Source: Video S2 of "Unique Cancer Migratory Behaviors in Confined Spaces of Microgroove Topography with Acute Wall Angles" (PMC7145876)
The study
The authors culture human mammary epithelial cell lines (normal MCF10A, non-invasive cancer MCF7, invasive cancer MDAMB231) on fibronectin-coated PDMS with microgrooves 100 µm wide and 40 µm high, with wall angles from 60 to 120°. They measure speed and persistence (distance migrated before a change of direction of more than 90°) along the walls and on flat surfaces.

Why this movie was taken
It is the example of MDAMB231 cells along a vertical (90°) wall, one of a set covering different cell types and wall angles. No drug treatment is stated. Single panel, transmitted light, no fluorescent marker, 10× objective. Imaging began 24 h after seeding, one frame every 5 min; the printed clock (h:mm) runs from 0:00 to 8:45. Printed scale bar 100 µm. The long dark horizontal line is presumably the groove wall, but it is not labelled.

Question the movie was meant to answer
How do MDAMB231 cells move and what shape do they take along a vertical microgroove wall, including direction, speed and any changes of direction?

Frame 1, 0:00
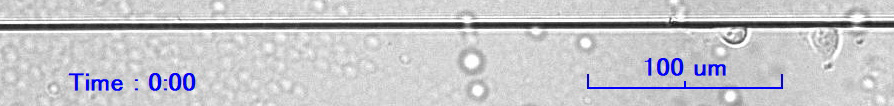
MDAMB231 cells are invasive, mesenchymal-like breast cancer cells that usually crawl singly. Elsewhere they are known to push out an actin-rich front, grip fibronectin through integrins and pull the rear forward by actomyosin contraction. Here the fibronectin-coated PDMS offers them a flat surface and, presumably at the long dark line, a 40 µm vertical wall. A cell in that corner can adhere to two planes at once, which probably restricts where protrusions can grow and favours travel along the wall in one of two directions. The movie tests whether such a cell elongates there, how fast it moves and how often it reverses.

At the start, two cells sit against the wall, roughly 45–50 µm apart and apparently not touching. One is compact, about 15 µm across and bright-edged, with faint material beside it along the wall, so it could be only partly spread or already polarised with a thin lamellipodium. A small dark feature some 30 µm away lies on the far side of the wall line and is probably a mark on the wall, not part of the cell. The other cell is teardrop-shaped, broad at the wall and tapering away from it, which suggests a retracting tail or a protrusion onto the flat surface. Most of the wall holds no recognisable cell. A single frame cannot show direction or speed.

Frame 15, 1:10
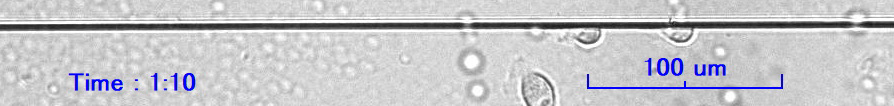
Both wall cells are migrating persistently in the same direction along the corner, the compact one leading. Each covers about 75 µm in 70 min, roughly 1.1 µm/min, with no reversal. The follower's rear starts at only about 0.6 µm/min and speeds up to about 1.2 once its taper on the floor is gone, by 0:10, so that taper was probably a tail whose release let the rear move. Each keeps a blunt, rounded rear and a low front tapering along the wall, with faint material ahead of the leader that is probably a thin lamellipodium; its compact shape is therefore a migrating form. Adhesion to both wall and floor probably confines protrusion to this axis, while rear contraction brings the body along. Their gap stays at about 46–52 µm with no visible contact, so the matching speeds need no mechanical link.

A third cell enters on the flat surface, its broad, ruffled lamella leading at 0:45 and much less distinct by 1:10, as it moves obliquely toward the wall.

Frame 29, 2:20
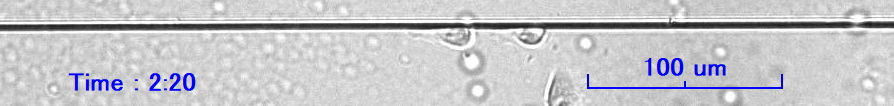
Both wall cells keep migrating along the corner in the same direction, with no reversal since the start. The follower holds about 1.1 µm/min, while the leader eases from about 1.05 to 0.8–0.9 µm/min, so their gap closes from about 47 to 37 µm, mostly after 1:55. This drift shows that each cell sets its own pace, with no visible contact. The rounded rear and the low front tapering along the wall persist in both, consistent with stable polarity: probably actin-driven protrusion along the corner and contraction behind.

The third cell, on the flat surface, keeps changing polarity and does not reach the wall in this interval. It backs largely out of view by 1:20, returns, and at 1:45 is rounded with a thin, broad lamella on the side the wall cells are heading toward. By 1:55 its faint front appears on the opposite side, and the body follows, elongating and moving partly out of view by 2:20. Competing protrusions, unconfined by a wall, could explain this turning.

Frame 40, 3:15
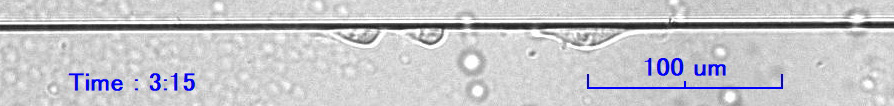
The third cell has now reached the wall and switched from roaming the flat surface to spreading along the corner. By 2:40 it pushes a broad, thin lamella toward the wall, and its rounded body, about 18 µm across, follows at roughly 1 µm/min. Once it touches, it spreads quickly, to about 28 µm along the wall at 3:05 and nearly 50 µm at 3:15, flattening against the wall with a tapered process each way. New adhesions on the wall probably hold the front, and protrusion is then channelled along the corner. The body stays nearly midway between the two processes, so the cell is bipolar and has not yet chosen a direction.

The other two cells continue in their original direction without reversing. The leader averages about 0.85 µm/min and the follower about 0.95, narrowing their gap from 37 to about 33 µm, still with no clear contact.

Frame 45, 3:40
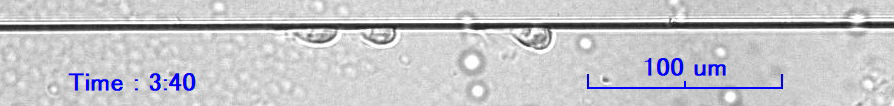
The third cell has now broken its bipolar symmetry and become a directed migrator, choosing the same direction as the other two. The opposite process gives way first, withdrawing by 3:25 while the future front hardly advances. Between 3:25 and 3:30 that end becomes a blunt rear and a thin process extends along the corner on the front side. The rear then pulls in at about 2.3–2.5 µm/min. The thin process lengthens at roughly 2 µm/min, but the front edge of the cell body behind it moves at only about 1 µm/min, so the body shortens from just over 40 to about 20 µm while its middle travels at about 1.6 µm/min. This order suggests rear-led polarisation: probably adhesions released at one end and actomyosin contraction drove the body toward the end still attached. Part of the speed may be recoil from the stretched state.

The leader (about 0.87 µm/min) and follower (about 0.98) continue without reversing, their gap narrowing from 33 to about 31 µm. The third cell remains well behind both, so visible contact did not set its direction; chance or an unseen cue remains possible.

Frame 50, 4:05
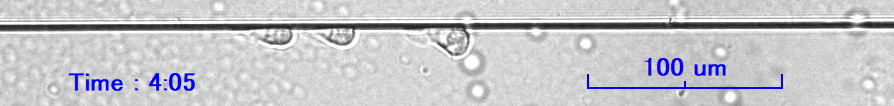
The third cell has moved from a fast contraction phase to steadier crawling, with its polarity intact. Its blunt rear advances at about 2.4 µm/min until 3:50, then slows stepwise to about 1 µm/min by 4:05, close to the other two cells. Early on the rear gains on the front, and the body rounds up and bulges from the wall. From 3:50 the thin front process and rear each advance about 18 µm in 15 min, so total length holds near 33 µm and the body becomes teardrop-shaped again. This supports the recoil idea: stored tension probably gave the early burst, and front protrusion and adhesion now set the pace.

The leader continues at about 0.9 µm/min. The follower slows to roughly 0.65 until 3:50, then recovers to about 1.0, so their gap stops closing (30 to 32 µm) without visible contact. The third cell is gaining on the follower, but its front remains about 25 µm behind. No wall cell reverses.

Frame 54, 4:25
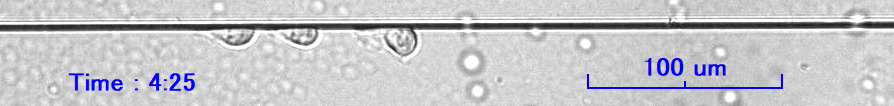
All three wall cells are now in steady, polarised crawling in the same direction, and the third is the fastest, having sped up again after its brief slowing to 1 µm/min. Its blunt rear advances about 27 µm in 20 min (roughly 1.3 µm/min) and its front keeps pace, so total length stays near 33 µm. This balance suggests that front protrusion and rear retraction are coupled, with actin-driven extension and new adhesion ahead matched by release and contraction behind, rather than leftover recoil. Its front is a thin, faint lamella that also fans a little onto the floor, so the corner guides protrusion without confining it to the wall. At 4:25 its body is drawn to a small point on the outer side; a fixed mark on the floor lies at the same place, so whether the cell is attached there is not yet clear.

The leader and follower both travel at 0.95–1.0 µm/min, holding their gap near 32 µm. The third cell's front closes on the follower's rear from about 26 to 19 µm, still without visible contact.

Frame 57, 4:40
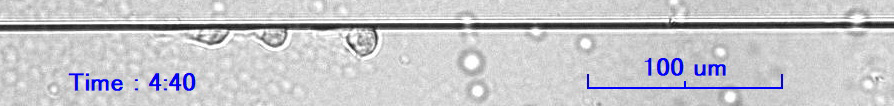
All three wall cells keep crawling the same way along the corner with their polarity unchanged, and the third remains the fastest. Its blunt rear advances about 20 µm in 15 min (roughly 1.4 µm/min), against about 1.05 for the follower and 0.9 for the leader. The third cell's total length stays near 33–35 µm, so protrusion and retraction remain coupled. Its front becomes narrower: the lamella fanning over the floor until 4:30 fades, leaving mainly a thin process along the wall by 4:40. Probably floor protrusion is withdrawn while adhesion in the corner persists. The small point on its outer side moves with the cell past the fixed floor mark, so it belongs to the cell and is perhaps a lagging floor attachment.

The third cell's front closes on the follower's rear from about 19 to 12 µm, and the follower-leader gap narrows to about 30 µm. No contact is clear, so contact inhibition is not yet tested.

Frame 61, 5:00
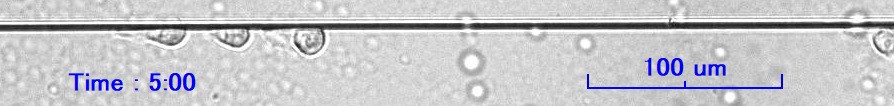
All three wall cells keep crawling the same way with stable polarity, and a fourth cell enters along the wall behind them, heading the same way. Its thin process lies along the corner by 4:55, ahead of a rounded body that advances about 7–8 µm by 5:00. This front-first arrival suggests it is already polarised.

The third cell remains fastest, its rounded rear advancing about 27 µm (roughly 1.4 µm/min), against about 1.1 for the leader and 0.95–1.0 for the follower. The leader pulls slightly ahead, widening their gap from 30 to 32 µm. The third cell's front narrows its distance to the follower's rear from about 12 to 7 µm, without clear contact, and the follower does not speed up. From 4:45 its ruffled lamella again spreads onto the floor, so the fading by 4:40 was probably one turn of repeated protrusion and withdrawal. The small outer point disappears, as expected if a lagging attachment let go.

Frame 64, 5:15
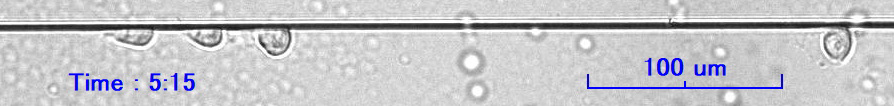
The fourth cell is now fully in view and is the fastest on the wall, its rounded body moving about 26 µm (roughly 1.7 µm/min) in the same direction as the other three. The process it had laid along the corner becomes faint while the body catches up. By 5:15 it is a compact cell about 15 µm long, slightly drawn out onto the floor. Probably contraction is bringing the body up to the front faster than new protrusion extends, though a very thin lamella could go unseen.

The third cell eases from 1.4 to about 1.2 µm/min, and its floor lamella becomes less distinct after 5:05, as its front comes within a few micrometres of the follower's rear. Early contact inhibition is possible, but contact is unresolved, polarity holds, and this lamella has faded and returned before.

The leader (about 1.1 µm/min) outpaces the follower (about 0.9), widening their gap from about 32 to 35 µm. The follower does not speed up as the third cell nears it, which argues against pushing.

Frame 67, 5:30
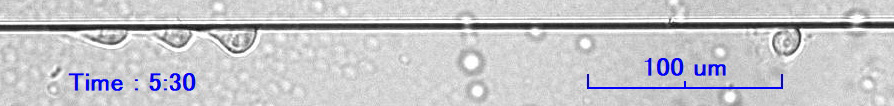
All four wall cells keep migrating the same way, and the third changes shape more than it changes speed. It still moves at about 1.2 µm/min while its compact body is drawn out into a teardrop, the thicker part lengthening from about 16 to 25 µm along the wall. The ruffled lamella on the floor ahead of it fades by 5:30. Probably firm adhesion in the corner now draws cytoplasm into the front while protrusion on the floor is withdrawn. No contact with the follower is clear, and neither cell turns, so contact inhibition remains unproven.

The follower recovers to about 1.05 µm/min as the leader slows to about 0.9, narrowing their gap from 35 to 33 µm. Such small reciprocal changes fit independent pacing.

The fourth cell remains fastest, slowing from about 2.0 to 1.5 µm/min. Its outward taper on the floor disappears by 5:25, probably a retracted trailing attachment. Faint material ahead of its rounded body suggests a thin lamella, so rounding does not mean it has lost polarity.

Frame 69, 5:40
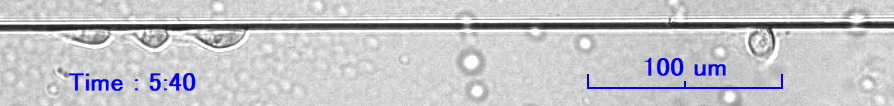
The third cell now elongates because its front keeps going while its rear lags, the reverse of its earlier contraction burst. From 5:30 to 5:35 the rear barely moves (about 0.2 µm/min), then recovers to roughly 0.9, while the thicker front advances at about 1.2 µm/min throughout. The body stretches from about 25 to 31 µm along the corner and flattens toward the wall. Probably rear adhesions released late while the front stayed attached and pulled. Contact inhibition would more likely stall the front; instead, it matches the follower's pace, with only faint material, at most, in the space between them.

The follower moves at about 1.2 µm/min and the leader at 0.9, narrowing their gap from 33 to about 29 µm.

The fourth cell, far behind, slows slightly to about 1.3 µm/min. It stays rounded, but a faint lamella fans over the floor on its front side at 5:35 and is much less distinct by 5:40, which supports active protrusion despite the round body. No cell reverses.

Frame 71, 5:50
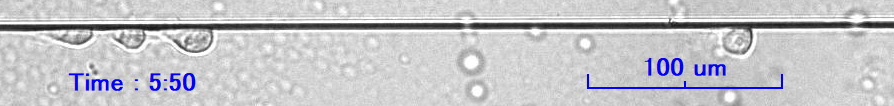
The third cell now releases the stretch it built up earlier. Its rear, which had lagged, advances at about 1.7 µm/min and outpaces the front, so the body shortens from about 31 to 25 µm and bulges farther from the wall. Rear adhesions probably let go and actomyosin contraction pulled the cell body toward the still-attached front. The tapered front stays along the corner, so polarity is unchanged. A faint, streaked lamella spans most of the space between it and the follower's rear at 5:45–5:50, so contact at the thin edge cannot be excluded, yet its front still advances at about 1.2 µm/min.

The leader goes through a similar cycle. Its rear slows to about 0.5 µm/min until 5:45 while the front continues and the body lengthens, then it catches up at about 1.4. Lagging and release therefore occur in a cell with none seen ahead of it, which weakens contact inhibition as the explanation.

The follower averages about 1.2 µm/min; its gap to the leader dips from 29 to about 25 µm, then recovers to 27. The fourth cell stays compact and holds about 1.2 µm/min. No cell reverses.

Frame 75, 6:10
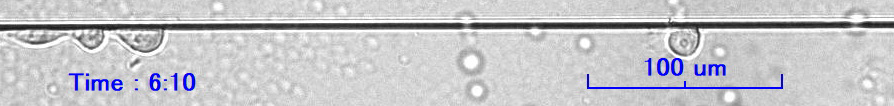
The cells are bunching into a tight file because the leader's rear lags while the cells behind keep their pace. The leader's body lengthens from about 21 to 30 µm: its front advances at roughly 1 µm/min, but its rear averages only 0.65 and hardly moves after 6:05, when its blunt end draws out into a tapered tail. Rear adhesions are probably holding while the front pulls, as in its earlier lag.

The follower holds about 1.1 µm/min, closing its rear-to-rear distance to the leader from 27 to 19 µm. Its tapered front lies within a few micrometres of the leader's tail, where contact cannot be excluded, yet it neither stalls nor turns.

The third cell slows from about 1.5 to 1.05 µm/min, matching the follower. Fading recoil or early contact could explain this, but its front keeps extending and its teardrop polarity holds. The fourth cell, with no neighbour nearby, stays rounded at about 1.35 µm/min, so a round body still supports persistent migration. No cell reverses.

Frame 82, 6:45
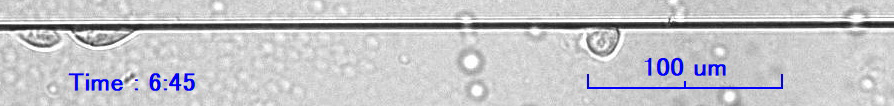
The third cell has stopped migrating and lost its clear front–rear polarity. Until 6:20 both ends advance at about 1.1–1.2 µm/min. By 6:30 its blunt rear has become a taper and its speed has dropped, and from 6:35 its front gains almost nothing while the tapered end creeps back about 2–3 µm. The body flattens from about 23 to 33 µm along the wall, a nearly symmetric spindle like the bipolar state when it first reached the wall. Probably rear contraction weakened and adhesion and spreading now act at both ends.

It stalls about 4–7 µm behind the follower's rear, little closer than the 6 µm or so it kept while still migrating at 6:10–6:25. Contact inhibition is possible, since thin edges may touch unseen, but closeness alone did not stop it earlier. Spontaneous repolarisation fits equally well, and it has not reversed.

The follower's rear also slows, from about 0.85 to 0.3 µm/min, while its front continues and its body lengthens from about 14 to 23 µm. The leader retracts its tail by 6:15, continues at about 1 µm/min and leaves view by 6:45. The isolated fourth cell stays compact and persistent at about 1.2 µm/min.

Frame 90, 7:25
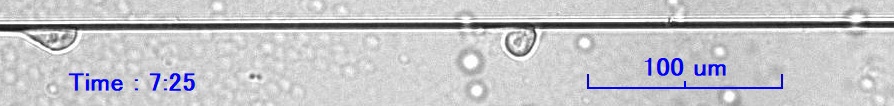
The third cell breaks out of its bipolar state and again migrates in the original direction, so its stall was a pause of roughly 25 min, not a reversal. It first spreads further, to about 40 µm by 6:50–6:55. Its tapered end starts to draw in by 7:00, and by 7:05 the rear has snapped forward a further 9 µm (nearly 2 µm/min) as a thin front process lengthens along the corner. The restart is not smooth: by 7:15 the rear has tapered again and all but stopped while the front keeps going, then it jumps about 10 µm (2 µm/min) by 7:20 and rounds off. The cell ends as a teardrop with a blunt rear, having averaged about 1.1 µm/min since 7:05. Stepwise release of rear adhesions and actomyosin contraction probably ended the pause, as in its first repolarisation.

The follower resumes at about 1.1 µm/min and leaves view by 7:20, having opened the gap to about 20 µm before the third cell restarts. That fits inhibition by a close neighbour, but the delay and the earlier solitary episode also fit spontaneous repolarisation.

The isolated fourth cell persists at about 1.1 µm/min. Its rear is briefly drawn onto the floor at 6:55–7:05, then rounds up, probably a released trailing attachment.

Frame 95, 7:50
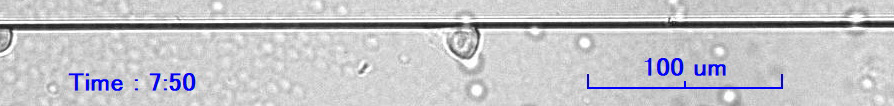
Both remaining wall cells keep crawling persistently in the original direction with stable polarity, so the third cell's restart has become sustained migration. Its rear advances about 33 µm in 25 min (roughly 1.35 µm/min), fastest until 7:35 (about 1.6). Over those first minutes the body shortens from about 28 to 23 µm as the rear gains on the tapered front, probably the last of the contraction phase. Its front then leaves view, and by 7:50 only the blunt rear remains.

The fourth cell, over 200 µm behind, holds about 1.15–1.2 µm/min, and its front and rear advance equally. Its body stays compact, about 16 µm along the wall. A thin, streaked lamella becomes distinct on the floor ahead of it at 7:45 and is shorter by 7:50, direct support for active protrusion from a rounded cell. At 7:50 its rounded outer edge becomes drawn to a point on the floor, perhaps a lagging attachment, though a fixed floor mark lies beneath it.

Neither cell reverses. A loose particle drifts the opposite way, which argues against flow pushing them.

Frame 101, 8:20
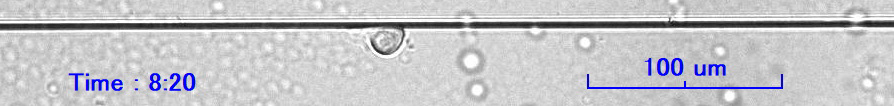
The fourth cell, now the only one on this stretch of wall, keeps crawling in the original direction and speeds up slightly. Its rear advances about 38 µm in 30 min, from roughly 1.1–1.3 µm/min at first to 1.4–1.5 after 8:10. The front of the body covers the same distance, so the body stays about 17 µm along the wall, and protrusion and retraction appear closely coupled. The third cell leaves view by 8:00, so persistence continues without a visible neighbour.

At 7:55 a streaked lamella fans onto the floor ahead of the body. It becomes faint by 8:00, leaving mainly a thin process along the corner, and fans out again by 8:10–8:20. Floor protrusion probably cycles while the corner attachment maintains direction.

The outer edge of the body remains drawn out at 7:55, now beyond the fixed floor mark, then rounds up by 8:00, so it was probably a lagging floor attachment that let go. A loose pair of particles drifts past this side of the cell from ahead at 8:05–8:15, and the cell does not turn.

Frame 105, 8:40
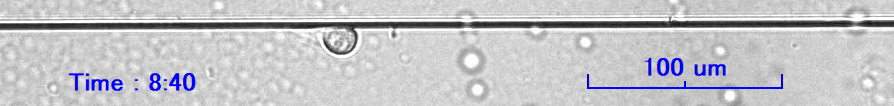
The fourth cell keeps crawling along the corner in the original direction, with protrusion and retraction still closely coupled. Its rear advances about 24 µm in 20 min (roughly 1.2 µm/min), slowing to about 1.0 by 8:30 and recovering to about 1.3, so the faster pace of 8:10–8:20 does not last. The front of the body covers the same distance, so the body stays about 17–18 µm along the wall.

The floor lamella at 8:20 is much less distinct at 8:25, leaving a short taper by the wall. A thin process along the corner reappears by 8:30–8:35, and by 8:40 a streaked lamella again reaches roughly 15 µm ahead. This further cycle occurs without a turn, so the corner attachment probably keeps the cell's direction while floor protrusions come and go.

The loose particles that came past from ahead trail a few micrometres behind the rear until 8:30, then fall behind. They are therefore probably debris, not fragments shed by the cell, perhaps carried along briefly by weak local drift or light sticking; no tether is visible.

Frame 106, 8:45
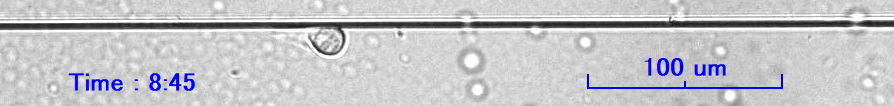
The fourth cell ends the movie still polarised and crawling along the corner in its original direction. Its blunt rear advances about 6 µm in 5 min (roughly 1.25 µm/min), and the front of the body gains slightly more. The leading contour, rounded at 8:40, now slopes into a cone that merges with a short streaked lamella on the floor. Probably firm adhesion beneath the lamella is drawing cytoplasm forward while rear contraction keeps pace. The particle behind drifts a few micrometres the opposite way, as loose debris would.

Across the movie, no wall cell visibly reverses once it is under way. Cells travel mostly at about 0.9–1.4 µm/min, as compact teardrops or rounded bodies, with brief stretching, contraction bursts and one pause. The third cell turned repeatedly on the floor but kept one direction on the wall, consistent with corner guidance stabilising polarity. All four went the same way while loose particles mostly drifted the opposite way, so flow did not carry them, but an unseen shared cue, weak flow included, cannot be excluded.

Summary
MDAMB231 cells crawl along the corner between wall and floor as separate, polarised units, with a tapered front along the wall and a blunt rear. Actin-driven protrusion, integrin adhesion to fibronectin and rear contraction probably drive this, although no molecules are labelled.

Two cells migrate along the corner from 0:00 until they leave view, the leader by 6:45 and the follower by 7:20. A third cell turns repeatedly on the floor, reaches the wall at about 3:00–3:05 and stretches to nearly 50 µm with a process at each end by 3:15. It then withdraws one end and moves off with the others by 3:40. It pauses as a spindle at about 6:35–7:00, restarts in two rear-release steps (7:00–7:05 and 7:15–7:20) and leaves by 8:00. A fourth, compact cell enters at 4:55 and is still migrating at 8:45. The wall thus seems to restrict the axis of protrusion, while each cell still stretches, contracts and sets its own pace.

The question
The movie answers partly. Along this wall, cells are compact teardrops or rounded bodies, mostly 15–30 µm long, stretching further when a rear lags or polarity is lost. From 0:00 to 4:05 the first two average about 1.0 µm/min; the fourth averages about 1.2 from 5:30 to 8:45. All four travel the same way, and none visibly reverses once under way; the third only pauses (6:45). Since the first two cross roughly 380–430 µm before leaving view, their persistence distances are minimum values. Loose particles mostly drift against the cells, so flow does not carry them, but a shared cue cannot be excluded. In the companion obtuse-wall movie, MDAMB231 cells travel both ways and reverse repeatedly, while two MCF10A cells on the vertical wall move steadily at about 1.0–1.2 µm/min. With four cells here, one angle and only one brief flat-surface track, this movie cannot show that a vertical wall increases speed or persistence.

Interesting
1. The third cell twice goes from a stretched, bipolar shape to migration with rapid rear withdrawal (3:15–3:40, 7:00–7:20). Rear release may select direction. The sequence is fairly clear at 5 min resolution; the mechanism is a guess. In Dictyostelium, a repellent starts migration by myosin II-dependent rear retraction before the front extends (PMC5863766). Imaging myosin II and paxillin, with local Rho activation or mild blebbistatin, would test it here.

2. The third cell stalls 4–7 µm behind the follower and restarts after the gap opens to about 20 µm. Contact inhibition is possible, but confidence is low: contact is unresolved, the cell had migrated about 6 µm behind the follower without stalling (6:10–6:25), its lamella had nearly bridged the gap at 5:45–5:50, and the first bipolar episode had no close neighbour. Membrane-labelled pairs at controlled spacing, compared with isolated cells, would test it.

3. The fourth cell stays round yet persistent, while its floor lamella repeatedly fades and returns (7:45–8:45). Corner adhesion may hold direction while floor protrusion only explores. The cycling is moderately certain; its role is not. Actin and adhesion imaging, with fibronectin restricted to wall or floor, would test it.

